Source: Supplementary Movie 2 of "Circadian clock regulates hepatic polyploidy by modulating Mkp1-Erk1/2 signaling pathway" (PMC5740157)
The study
The authors compare livers and cultured hepatocytes from wild-type mice and from Per-null mice, which lack function of all three Period clock genes. They ask whether the clock affects how hepatocytes renew themselves, including how they divide and how many nuclei and chromosome sets they contain.

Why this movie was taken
It follows a hepatocyte in culture continuously over a long period. According to the text, the traced cells are Per-null primary hepatocytes, isolated from mice about 3 weeks old and grown on collagen-coated dishes. Imaging is label-free phase contrast (10x objective), in a single panel, with no fluorescent marker. Recordings were taken at 10 min intervals; no clock or scale bar is visible in the first and last frames. Red text is printed on the first frame. In the companion movie red broken lines outline the cell; the red dots here probably do the same. Yellow arrows probably mark nuclei or chromosomes, as in a related figure.

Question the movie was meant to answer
What happens to the followed cell, and to the number and size of its nuclei, over time in culture?

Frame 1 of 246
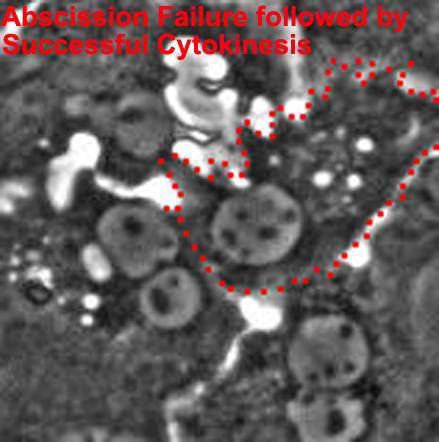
These are Per-null mouse hepatocytes packed into a sheet on collagen. Hepatocytes are unusual in that many carry extra chromosome sets, either in one enlarged nucleus or split between two. In other work, such cells arise largely around weaning, when a hepatocyte completes mitosis but fails to finish cytokinesis and so keeps both daughter nuclei. If a binucleate cell divides again, its chromosomes can gather on a common spindle, so that each daughter inherits one larger nucleus. These cells come from mice of about that age, and the movie follows one cell to see whether its divisions end in separation; the printed title announces a failed abscission and then a successful cytokinesis, neither of which has happened yet.

The outlined cell is in interphase: its single visible nucleus is round and smooth-edged, with several dark nucleoli and no condensed chromosomes. Part of the cell lies outside the view, so a second nucleus cannot be fully excluded. Paired nuclei below and to the left, unequal in size, probably belong to a binucleate neighbour. The cell is still flat and attached to its neighbours; the bright, swollen seams between cells are probably bile canaliculus-like spaces, and the bright cytoplasmic spheres probably lipid droplets. Nuclear size hints at DNA content, but phase contrast cannot measure ploidy.

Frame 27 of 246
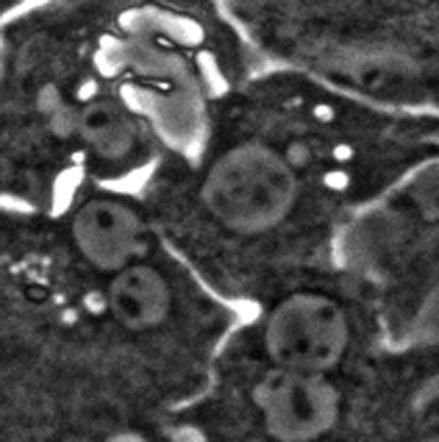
Over roughly two hours the followed hepatocyte stays in interphase, but its nucleus may now be preparing for division; the opening image is held still under the title, so the interval is shorter than the frame count suggests. The nuclear outline is still smooth and closed, and its area has grown by about a tenth. The nucleoli stayed sharp for most of the interval, then became fainter and the nucleoplasm more granular near the end. Neighbouring nuclei, including the probable binucleate pair, keep crisp nucleoli, so a general focus change is unlikely, though a local tilt or height difference is possible. Nucleoli disassemble as CDK1 activity rises and chromosomes condense, so this cell is probably in late G2 or early prophase; no distinct chromosomes are visible and it has not rounded up.

Cell contacts are also remodelling: the convoluted space beside the cell has opened into a broader pocket with a grey centre, extending toward the nucleus. It may be a canaliculus-like lumen widening with fluid, as suggested earlier, or a gap formed as actomyosin tension pulls neighbours apart; phase contrast alone cannot decide.

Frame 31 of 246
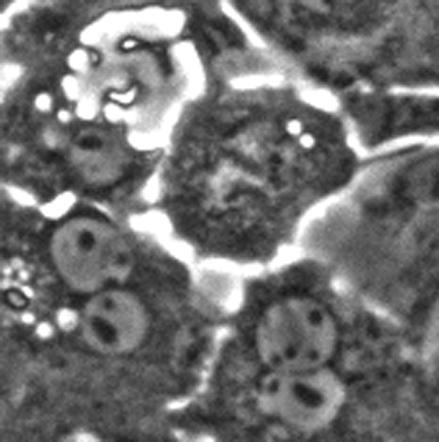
The followed hepatocyte has entered mitosis, confirming that it was close to division. Its nuclear outline and nucleoli disappear within one 10-minute step, leaving an irregular pale patch, so the nuclear envelope has probably broken down as CDK1 phosphorylates lamins and nuclear pores. The patch then breaks into uneven pale areas with short streaks, probably the organelle-poor spindle region and condensed chromosomes. No clear metaphase plate or separated chromosome sets are visible, so prometaphase fits best.

Over the next 20 to 30 minutes the cell draws in and rounds up, probably through cortical actomyosin tension and loosened adhesion, making room for the spindle. Gaps open around most of its edge, although phase halos exaggerate their brightness. The rounded border now separates it from the paired nuclei below, supporting entry with a single nucleus. Neighbours keep intact nuclei, so this is one cell's cycle rather than a sheet-wide response.

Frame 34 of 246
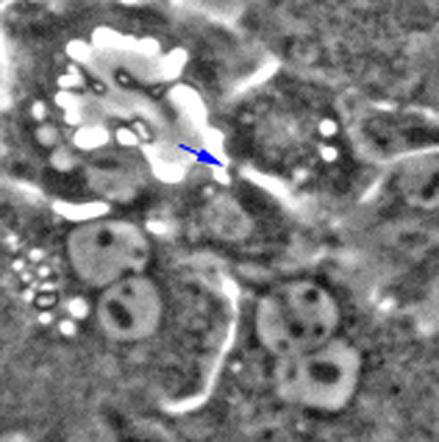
The followed hepatocyte has segregated its chromosomes and cleaved almost completely, but its two halves still share a narrow bridge. After the prometaphase-like stage, the pale spindle region stretches into a long band while the cortex indents on one side, suggesting anaphase with early furrowing; metaphase probably fell between the 10-minute samples. Within the next 10 minutes, the furrow cuts deep between two cell bodies, probably driven by a RhoA-activated actomyosin ring. It ingresses mostly from the side opposite the large lumen-like space, leaving the connection beside that space, where the authors' arrow points. In other polarized epithelia, furrows likewise close toward the apical surface.

By the current frame, each half holds one pale, rounded patch without clear nucleoli, probably a nucleus re-forming in telophase as CDK1 activity falls. The halves also spread and the surrounding gaps narrow, consistent with renewed adhesion. The bridge persists, so abscission, the final cut, is not evident; the halves could still separate or re-fuse into one binucleate cell.

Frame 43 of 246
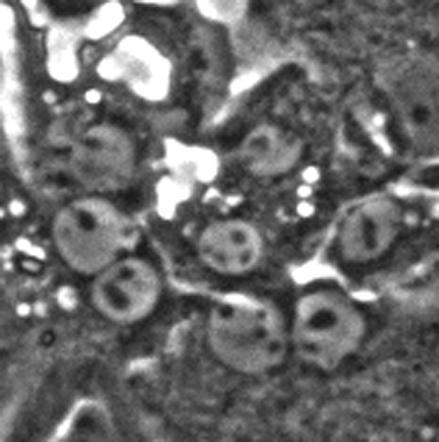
The followed hepatocyte has apparently undone its cleavage and become binucleate, the failed abscission its title announced. Over about an hour, the cleft between the two halves thins and shortens, its inner end retreating from the bridge beside the lumen. By the current frame granular cytoplasm appears continuous between the two nuclei. The bridge probably widened as the cortex relaxed before the final cut. This differs from the failure described in weaning-age hepatocytes, in which RhoA is not recruited and the contractile ring never forms [PMC3485502]; here the furrow cut deep, so the fault lies later, in stabilizing or severing the bridge. Tightly re-adhered membranes could also hide a boundary in phase contrast, so shared cytoplasm is inferred.

Both nuclei return to interphase: nucleoli sharpen first in the lower one, then in the upper, as rRNA transcription presumably resumes. Each is only about half the area of the nucleus that entered mitosis, as expected if the chromosome sets were split evenly between them.

Between the last few samples, the neighbouring lumen abruptly shrinks into separate pockets. It probably contracted or emptied, but this follows the cleft's disappearance, so it is unlikely to have caused it.

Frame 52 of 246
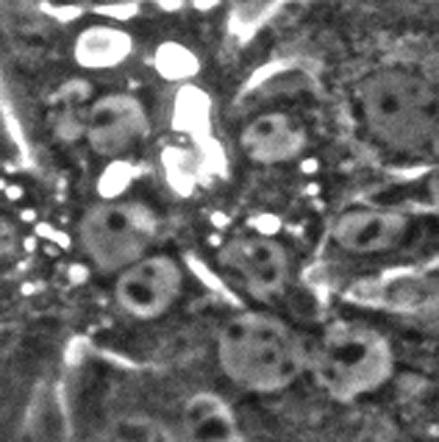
The followed hepatocyte remains binucleate for another 90 minutes, supporting a lasting failure of abscission rather than a brief pause in separation. No cleft re-forms between its nuclei, and granular cytoplasm with lipid-like droplets still fills the space between them. The nuclei drift slightly apart as the cell keeps spreading, but do not merge, so any fusion of chromosome sets would probably have to await another mitosis. Both keep nucleoli, consistent with G1. The lower nucleus shows two round nucleoli and a third that becomes elongated and blurred as that side of the nucleus loses contrast and flattens against the cell border, probably through a change in focus or cell height.

The adjoining lumen-like space recovers, so its earlier shrinkage was reversible: its pockets join early, then lengthen. A second pocket swells within about 30 minutes along a seam between two neighbours, probably by fluid secretion or redistribution. Small bodies beside one neighbour's nucleus become clearer; they could be nuclear lobes or micronuclei, but without DNA labelling neither can be confirmed.

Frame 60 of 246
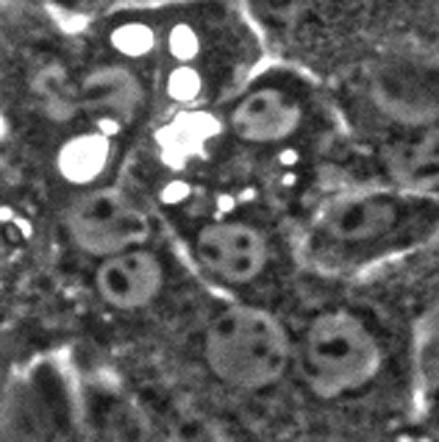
The followed hepatocyte stays binucleate through another 80 minutes. Both nuclei keep smooth outlines and distinct nucleoli, and no cleft returns between them. The lower nucleus rounds up again and its third nucleolus sharpens beside the other two. Neither nucleus shows signs of condensation, which fits continued interphase.

The main activity is at the cell borders. The lumen-like space beside the cell keeps its elongated form for about 50 minutes, while a small ringed body swells in its side, perhaps a membrane bleb or invagination. The space then narrows to a neck and splits within about 30 minutes into a round pocket and a lobed one. Local actomyosin contraction is a plausible cause, as in canaliculi elsewhere [PMC4867683]. A nearby pocket instead swells and rounds, probably by gaining fluid. The gap between the followed cell and its binucleate neighbour thins into a longer seam, suggesting re-adhesion; that neighbour's nucleus becomes notched beside it, perhaps from local compression.

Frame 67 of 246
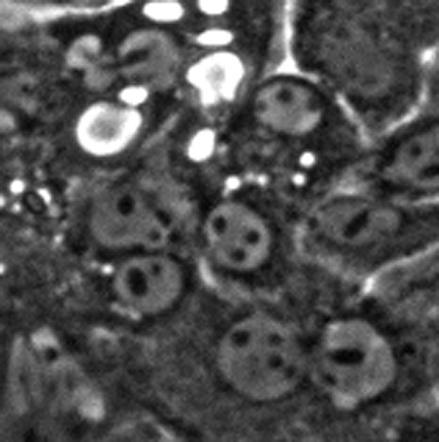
The followed hepatocyte remains binucleate and in interphase for another 70 minutes. Its two nuclei stay about as far apart as before with no cleft between them, and the lower one keeps its three sharp nucleoli, so nothing suggests a delayed abscission or a new mitosis.

The sheet around it continues to rearrange. The seam with the binucleate neighbour fades from a long line to a short arc beside the lower nucleus, supporting the re-adhesion suggested earlier. The upper border of that neighbour also shifts toward the lumens, probably as it spreads. Its notched nucleus now carries a persistent side lobe even though the gap has closed, so pressure from the gap alone is a weaker explanation; cytoskeletal pulling is possible.

The lobed lumen first smooths into a compact form, then becomes indented again, perhaps as its walls relax and contract. The nearby round pocket enlarges modestly and gains a grey centre, consistent with continued fluid accumulation. These lumens thus change separately, not as one connected space.

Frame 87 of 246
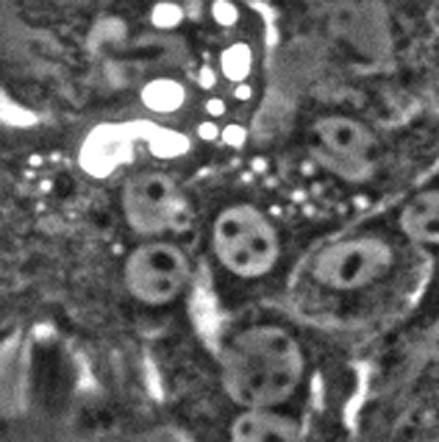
The followed hepatocyte remains binucleate and in interphase for more than three hours. Its lower nucleus keeps three nucleoli, and the upper one slides sideways and develops a deep groove, perhaps a fold imposed by the cytoskeleton or crowding. More bright spheres gather between them; these are probably lipid droplets accumulating or being brought into view, since phase contrast cannot identify lipid.

The neighbouring lumens remodel more sharply. The round pocket appears to take in a small adjacent one within about an hour, then enlarges. The lobed lumen lengthens and stays intact for about two hours, then breaks up within a single 10-minute step into a cluster of round bodies, probably pinched apart or ruptured as its walls contracted. The enlarged pocket bends over the following hour and loses its grey centre, suggesting collapse or emptying. Their ability to join weakens my earlier view that they behave separately.

The seam with the binucleate neighbour lengthens, fluctuates, then widens into a wedge, so its re-adhesion was temporary. On the other side, a neighbour becomes ringed by a distinct border but keeps its nucleolus, consistent with partial retraction rather than mitosis.

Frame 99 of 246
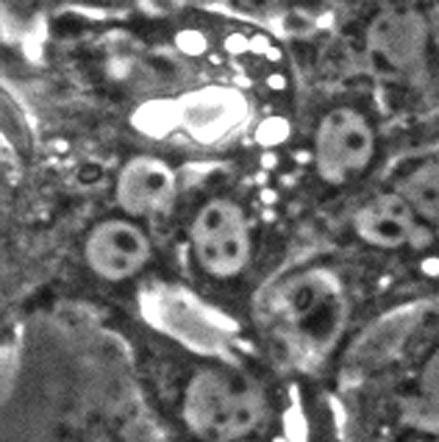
The followed hepatocyte remains binucleate and in interphase for another two hours. Its lower nucleus lengthens but keeps three nucleoli. The upper nucleus loses its deep groove within about 20 minutes and becomes a smoother oval, so the fold was reversible, as expected if cytoskeletal or crowding forces imposed it. No cleft forms between them.

The large lumen recovers its grey centre and arches around a small knob of its wall, then flattens into two lobes as that indentation shallows in the last 20 minutes. Its earlier collapse was therefore temporary; refilling and local wall contraction could explain the cycle. Two neighbouring spheres draw together and become one larger body, probably by fusion.

Cell contacts weaken elsewhere: the wedge below the binucleate neighbour widens, and a second gap opens between that neighbour and the followed cell. The ringed neighbour draws in further; its nuclear outline blurs beside a dark patch while a ring-like nucleolus persists. This may be rounding, stress or early death, but condensed chromosomes are not evident.

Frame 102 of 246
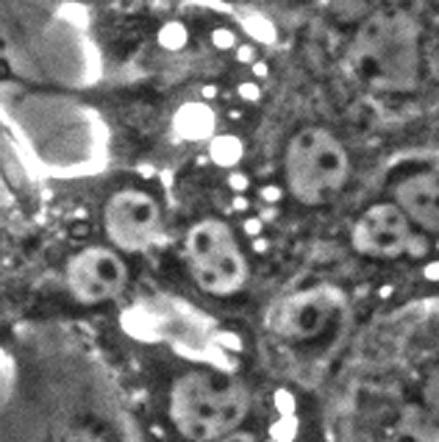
The sheet beside the followed hepatocyte gives way and its large lumen collapses, while the cell itself stays binucleate and in interphase. The lumen holds its two-lobed form for the first 10 minutes, shrinks to a compact oval in the next step, then rounds into a smaller sphere. Loss this fast suggests contraction or leakage rather than gradual reabsorption. In the same step, borders separate beyond the lumen, then widen into two smooth, apparently cell-free spaces divided by a thin cytoplasmic strand. Actomyosin tension probably pulled weakened adhesions apart; rupture could also have drained the lumen, but the order is unresolved.

Nuclei nearest the new spaces shift together away from the collapsed lumen, while more distant ones move less, consistent with recoil of the sheet. The gap between the followed cell and its binucleate neighbour narrows to a branched seam. The followed cell's lower nucleus bends slightly but keeps three nucleoli, so this is mechanical deformation rather than mitotic entry.

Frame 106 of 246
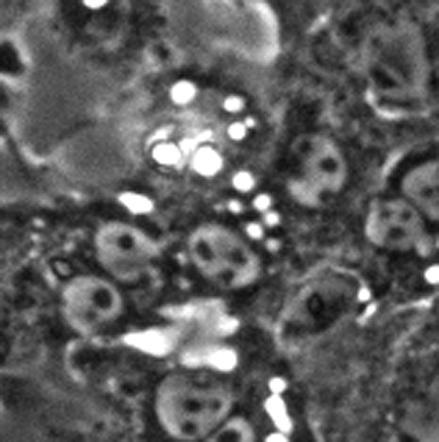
The sheet's tear first enlarges, then its steep margin relaxes, while the followed hepatocyte remains binucleate and in interphase. The strand dividing the cell-free spaces thins and loses its connection to the margin within 20 minutes, joining them as the rim pulls into a taut corner, consistent with continued tension. Within the next 20 minutes that thick rim breaks up and flattens. The bordering cells are probably spreading thin lamellae into the gap, although collapse of a damaged edge is also possible. Another smooth space opens farther along the sheet, so the tissue is not simply healing.

In the followed cell, the lower nucleus turns and rounds but keeps three nucleoli, whereas the upper nucleus is deeply indented again in the last 10 minutes, supporting reversible mechanical folding. The binucleate neighbour's upper nucleus tapers toward the followed cell, suggesting cytoskeletal pulling. The ringed neighbour's nuclear region darkens and its outline is lost, making stress or degeneration more likely, but death is unconfirmed.

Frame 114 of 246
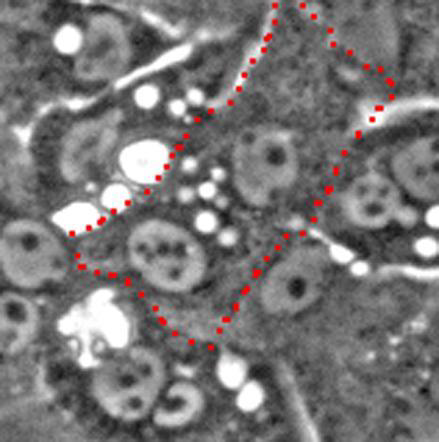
The torn sheet reseals around the followed hepatocyte, which stays binucleate and in interphase; the authors' outline again encloses both nuclei as one cell. Within about 30 minutes, granular cytoplasm replaces most of the smooth space and narrow seams mark new cell borders, so bordering cells probably spread lamellae and re-adhered. Nuclei on the torn side move farther outward than those opposite, consistent with the sheet stretching back as tension redistributes.

The followed cell's nuclei are also growing. Each broadens by about a quarter in this interval; one nucleus of the binucleate neighbour broadens nearly as much, so renewed flattening explains much of it. But since re-forming, the upper nucleus has gained about 70% in area and the lower about 40%, while that neighbour's nucleus is no larger than it was then. Such growth fits DNA replication and passage toward G2, though phase contrast cannot measure DNA. The upper nucleus loses most of its deep indentation, and the lower now shows four nucleoli, from separation or a change in focal depth.

A nucleus emerges beside the lumens as its cell flattens, and a small nucleus farther below folds into a hook. The ringed neighbour regains a smooth nucleus with a sharp nucleolus, so my suggestion of degeneration was wrong; temporary retraction fits better.

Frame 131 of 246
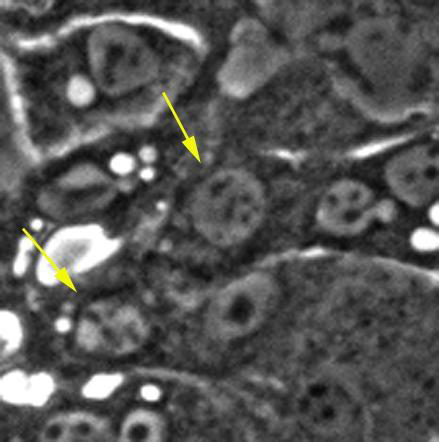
The followed hepatocyte re-enters mitosis and its two nuclei give rise to one nucleus in each of two daughters. The upper nucleus blurs first while the lower keeps crisp nucleoli, but within 30 minutes both lose their outlines in the same 10-minute step, consistent with shared cytoplasmic CDK1 activity driving near-synchronous envelope breakdown. Over the next half hour the cell rounds up and gaps open around it. At about 70 minutes two compact, dark bars, probably the separated chromosome sets, face each other across one pale band while the cortex indents on both sides. This fits late anaphase on a single bipolar spindle, so the chromosomes of both nuclei were probably pooled. Ten minutes later the cell is cleaved, and the authors mark the bridge between the daughters.

Single nuclei then become clear in each daughter, with several nucleoli as interphase resumes. If DNA replicated during the preceding 13–14 hours, as the growth of both nuclei suggests, each should carry a doubled set. The upper one is already about half as large again in area as the nuclei were soon after the first division; the lower is not yet clearly larger.

A faint seam remains between the daughters instead of the cleft steadily retreating, supporting the cytokinesis announced as successful, although phase contrast cannot resolve abscission itself. Neighbours keep intact nuclei.

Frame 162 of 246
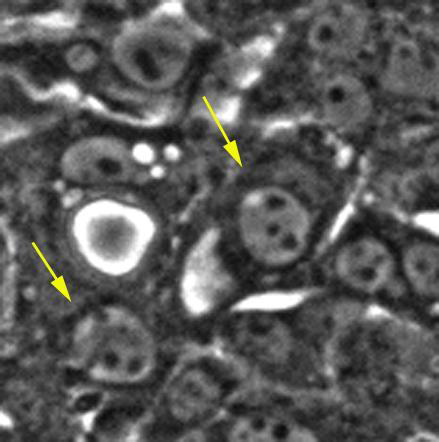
The two daughters settle into interphase as separate, mononucleate cells over about five hours, strengthening the case for successful cytokinesis. Their seam sharpens within two hours; a small pocket at its lower end then grows into a crescent between them. In HepG2 liver cells, sister cells can build a new apical lumen at the site of cytokinesis [PMC3866089], so this may be a young canaliculus, though an adhesion gap is possible.

The lower daughter's lumpy nucleus rounds and enlarges with distinct nucleoli, consistent with chromatin decondensation and nuclear import. Both daughter nuclei now have about one and a half times the area that this cell's two nuclei had at the same time after the first division. For nuclei of similar shape that is roughly twice the volume, as expected if each inherited a doubled chromosome set, but size cannot establish ploidy.

The older lumen briefly narrows, swells, flattens, then rounds up, probably through fluid secretion opposed by wall contraction. Below the daughters, a neighbour with one nucleus divides: its nucleus vanishes in one 10-minute step, two dark bars, probably chromosome sets, lie apart 20 minutes later, and a cleft then separates two bodies, each of which re-forms a nucleus. The whole sequence takes about an hour, so the culture supports ordinary division around the followed lineage too.

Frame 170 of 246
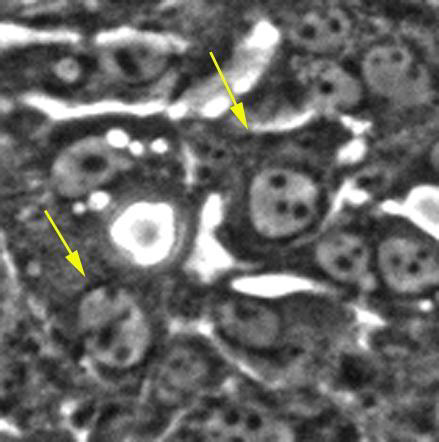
Both daughters stay mononucleate and in interphase for another 80 minutes, with no sign of the border between them regressing. The upper nucleus remains smooth with three clear nucleoli, whereas the lower one becomes narrower and more grooved, probably through mechanical deformation, since it keeps its nucleoli and shows no condensed chromosomes.

The crescent between the daughters first extends a tapering tip along the cell border, then becomes narrower and angular. Its corners follow the cell edges instead of rounding up under fluid pressure, so the adhesion gap suggested earlier gains weight, although a young canaliculus remains possible. The older lumen shrinks steadily and its grey centre contracts, as expected if its walls tighten or fluid leaves.

Beyond the upper daughter, long borders widen and a neighbour's large round nucleus becomes flattened between two of them. Nuclei around the daughters shift mostly the same way, suggesting a common pull across the sheet, probably from actomyosin tension, although some stage drift could contribute.

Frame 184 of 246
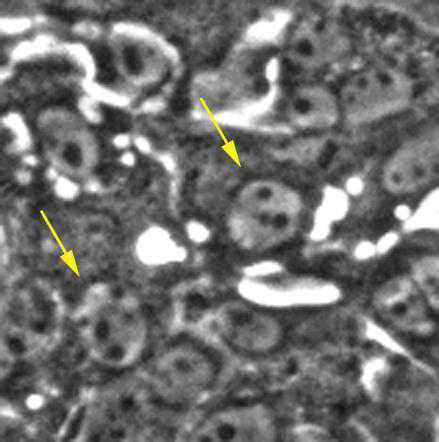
The space between the daughters collapses over about 140 minutes, while both stay in interphase with one nucleus each. The angular gap extends a foot toward the spindle-shaped space beneath the upper daughter, then shrinks within about 50 minutes to a small round pocket as that space thickens. Its fluid may have drained there while the cell edges re-adhered, although lumen contraction remains possible. The daughters' border is now hard to trace, so their continued separation is inferred; gap closure alone does not show refusion.

The older lumen loses its grey centre and also contracts, perhaps under the same local tension. On the upper daughter's opposite side, the seam becomes a chain of round pockets. That daughter's nucleus keeps three nucleoli; the lower one narrows further, with a small lobe at one end, consistent with deformation rather than division.

Beyond the upper daughter, the neighbour flattened between borders draws in and becomes ringed by gaps, but its prominent nucleolus argues against mitosis.

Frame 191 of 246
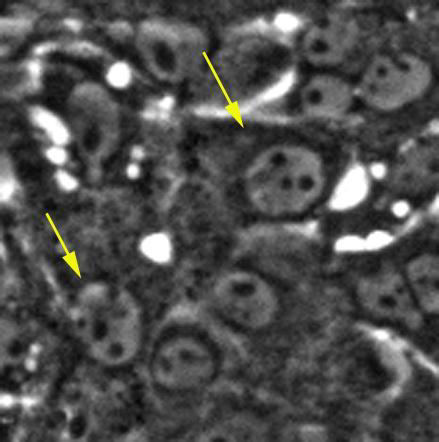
Contacts around the two daughters tighten while both stay in interphase with one nucleus each. Within the first 10 minutes, the small pocket between them disappears and the spindle-shaped space beneath the upper daughter collapses to thin seams. Their near-simultaneous loss fits connected gaps emptying as cell edges re-adhere, though contraction could do the same. The older lumen survives as a compact body, so this is not a general loss of lumens.

The daughters' nuclei then move farther apart, mainly as the upper one shifts away with its neighbours, consistent with sheet recoil or spreading. It keeps three nucleoli and looks slightly broader, perhaps from flattening; the lower one deepens the notch beside its lobe. Their shared border remains hard to trace.

Beyond the upper daughter, the ringed neighbour's gaps narrow, so its retraction was temporary. A nearby nucleus elongates and by 50 minutes has drawn out a narrow tail, which persists. Cytoskeletal pulling is likely, since its nucleolus stays intact.

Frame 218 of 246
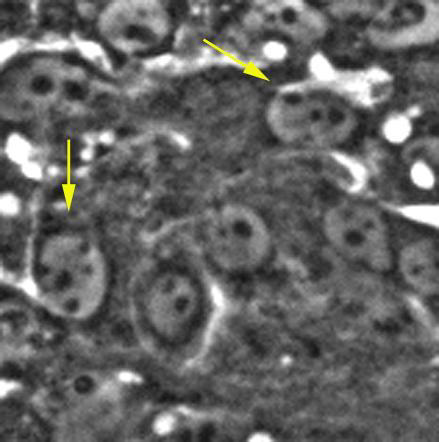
Both daughters keep one nucleus each and stay in interphase for another four and a half hours, and the sheet moves their nuclei farther apart. A curved seam sharpens between them during the last 90 minutes or so. It is probably part of their shared border, which would support lasting separation, although its ends cannot be traced.

The lower nucleus broadens and largely absorbs its lobe, so that deformation was reversible. The upper nucleus stays smooth and round for about three hours, then becomes lumpy as the spaces beside it shift. By the current frame it is a flatter, dented oval, with its nucleoli still visible. Mechanical squeezing therefore fits better than mitotic entry.

The older lumen between the daughters disappears within the first 90 minutes, probably by emptying or contraction. Beside the upper daughter, a wedge-shaped pocket swells into a crescent, then breaks into several bodies. A neighbour beneath the daughters draws in and a gap opens along one side, but its nucleus stays intact.

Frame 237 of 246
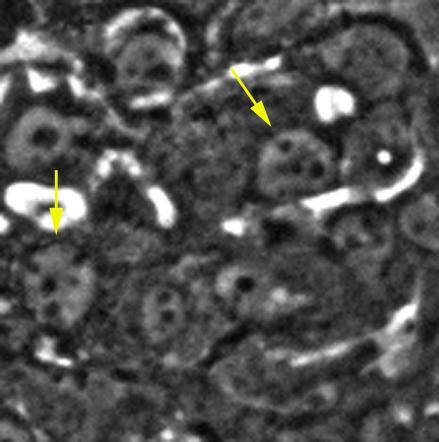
Both daughters stay mononucleate for another three hours, while the upper one's nucleus is squeezed hard and then recovers. Over the first two hours, the spaces above it merge into one long pocket that drapes across its edge, then break up, and the crescent beneath opens into a three-way gap before flattening into a seam. The nucleus distorts and its outline blurs as they rearrange, then shows a groove nearly dividing it, but within an hour it is a rounded oval with three nucleoli. Reversible folding, probably from cytoskeletal tension or crowding, fits better than division or true nuclear splitting.

The lower nucleus becomes lumpier and fainter near the end, but neighbouring nuclei dim too, so focus may contribute. Small spaces above it join into a broad pocket with a grey centre, probably a refilling lumen. Between the daughters, part of the border swells into an arch of pockets, though a continuous boundary is still not traceable. The retracted neighbour's gap opens wider, then closes; another cell nearby draws in transiently.

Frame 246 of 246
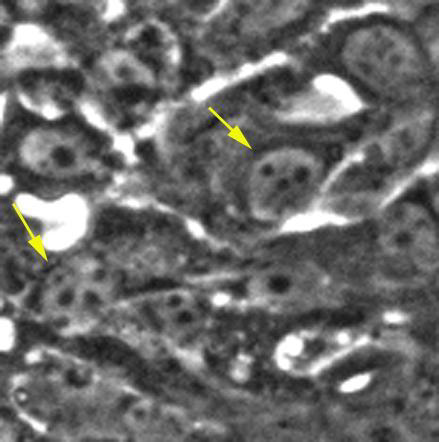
The followed lineage ends as two mononucleate daughters in interphase, and the border between them is now better defined. Over the last hour or so, the arch of pockets between them narrows and flattens into a seam running from the lumen toward the space beneath the upper daughter. That nearly continuous boundary is the strongest support yet for completed cytokinesis. The upper nucleus keeps three nucleoli; the lower one's nucleoli become crisp again, so its earlier fading was probably largely focus.

The lumen beside the lower daughter loses its grey centre and becomes two-lobed, probably by wall contraction or fluid loss, while the pocket above the upper daughter swells into a wedge. A new seam opens beside the upper nucleus within the last hour, so contacts are still remodelling.

One nucleus became two by failed abscission, then one per daughter after both chromosome sets apparently shared one spindle. Each daughter should therefore hold a doubled set, but ploidy is unmeasured, and one Per-null lineage cannot show that clock loss caused the failure.

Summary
A hepatocyte can gain chromosome sets by completing mitosis without finally separating. Times here start when the held title image begins to move. This Per-null cell began in interphase with one visible nucleus. Its envelope broke down at about 2 h, and by 3 h it had segregated its chromosomes and cleaved down to a bridge beside a lumen-like space. By 4.5 h the cleft had regressed, leaving two nuclei in apparently shared cytoplasm.

The cell stayed binucleate for about 12 h while its nuclei grew, lumens filled and emptied around it, and the sheet tore (about 14 h) and resealed (by about 16 h). Soon after, both nuclei lost their outlines nearly together, as expected if mitotic kinase activity spread through shared cytoplasm. Two probable chromosome sets then separated along what looks like one spindle, and by about 18 h there were two daughters, each with one nucleus. They kept one nucleus each to the end (about 38 h), although the nuclei deformed reversibly. Their border was sometimes untraceable but nearly continuous at the end.

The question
The movie answers the question clearly for nuclear number and partly for size. One nucleus became two after failed abscission (frames 31–43; still binucleate in 52 and 102), then one in each of two daughters after the next mitosis (frames 114–131; maintained in 170 and 246). The two re-formed nuclei each had about half the area of the original nucleus; they then grew by about 40–70% before the second mitosis, while a neighbour's nucleus showed no net growth. A few hours after the second division, each daughter nucleus had about one and a half times the area of the binucleate cell's nuclei at the same age (frame 148 against 59–60). This fits a doubled chromosome set, although the daughters' nuclei did not exceed the original pre-division nucleus, which had probably already replicated. A shared spindle is supported by two dark bars facing across one pale band (frame 121). Nuclear height and ploidy were not measured, final abscission was not resolved, and one lineage without a matched wild-type comparison cannot show that Per loss caused the failure.

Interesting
First, the binucleate cell entered mitosis within about three hours of the tear and soon after resealing. In dense epithelia, wounding or stretch releases G2-held cells into mitosis through E-cadherin tension and loss of Wee1, with Piezo1 perhaps acting in parallel [PMC7617330]. Tension might have set the timing here, but the nuclei were already growing before the tear. Confidence is low, from one coincidence; stretching the sheet with FUCCI reporters, with E-cadherin or Piezo1 blocked, would test it.

Second, the first furrow cut mainly from the side away from the lumen, and the bridge that re-opened lay beside it, so apical polarity might influence whether a bridge holds. Against a simple link, the second bridge also lay close to a lumen and held, and the companion movie shows abscission failure in a sparsely plated cell with no obvious lumen. Confidence in a causal link is low. Imaging RhoA, anillin, Aurora B and an apical marker across many divisions, with polarity disrupted, would test it.

Third, nuclei folded deeply, even nearly in two, and recovered within about an hour or less, often as neighbouring spaces rearranged. Actomyosin tension or crowding is likely, with moderate confidence. Lamin and DNA labels with blebbistatin could test this and reveal any DNA damage.

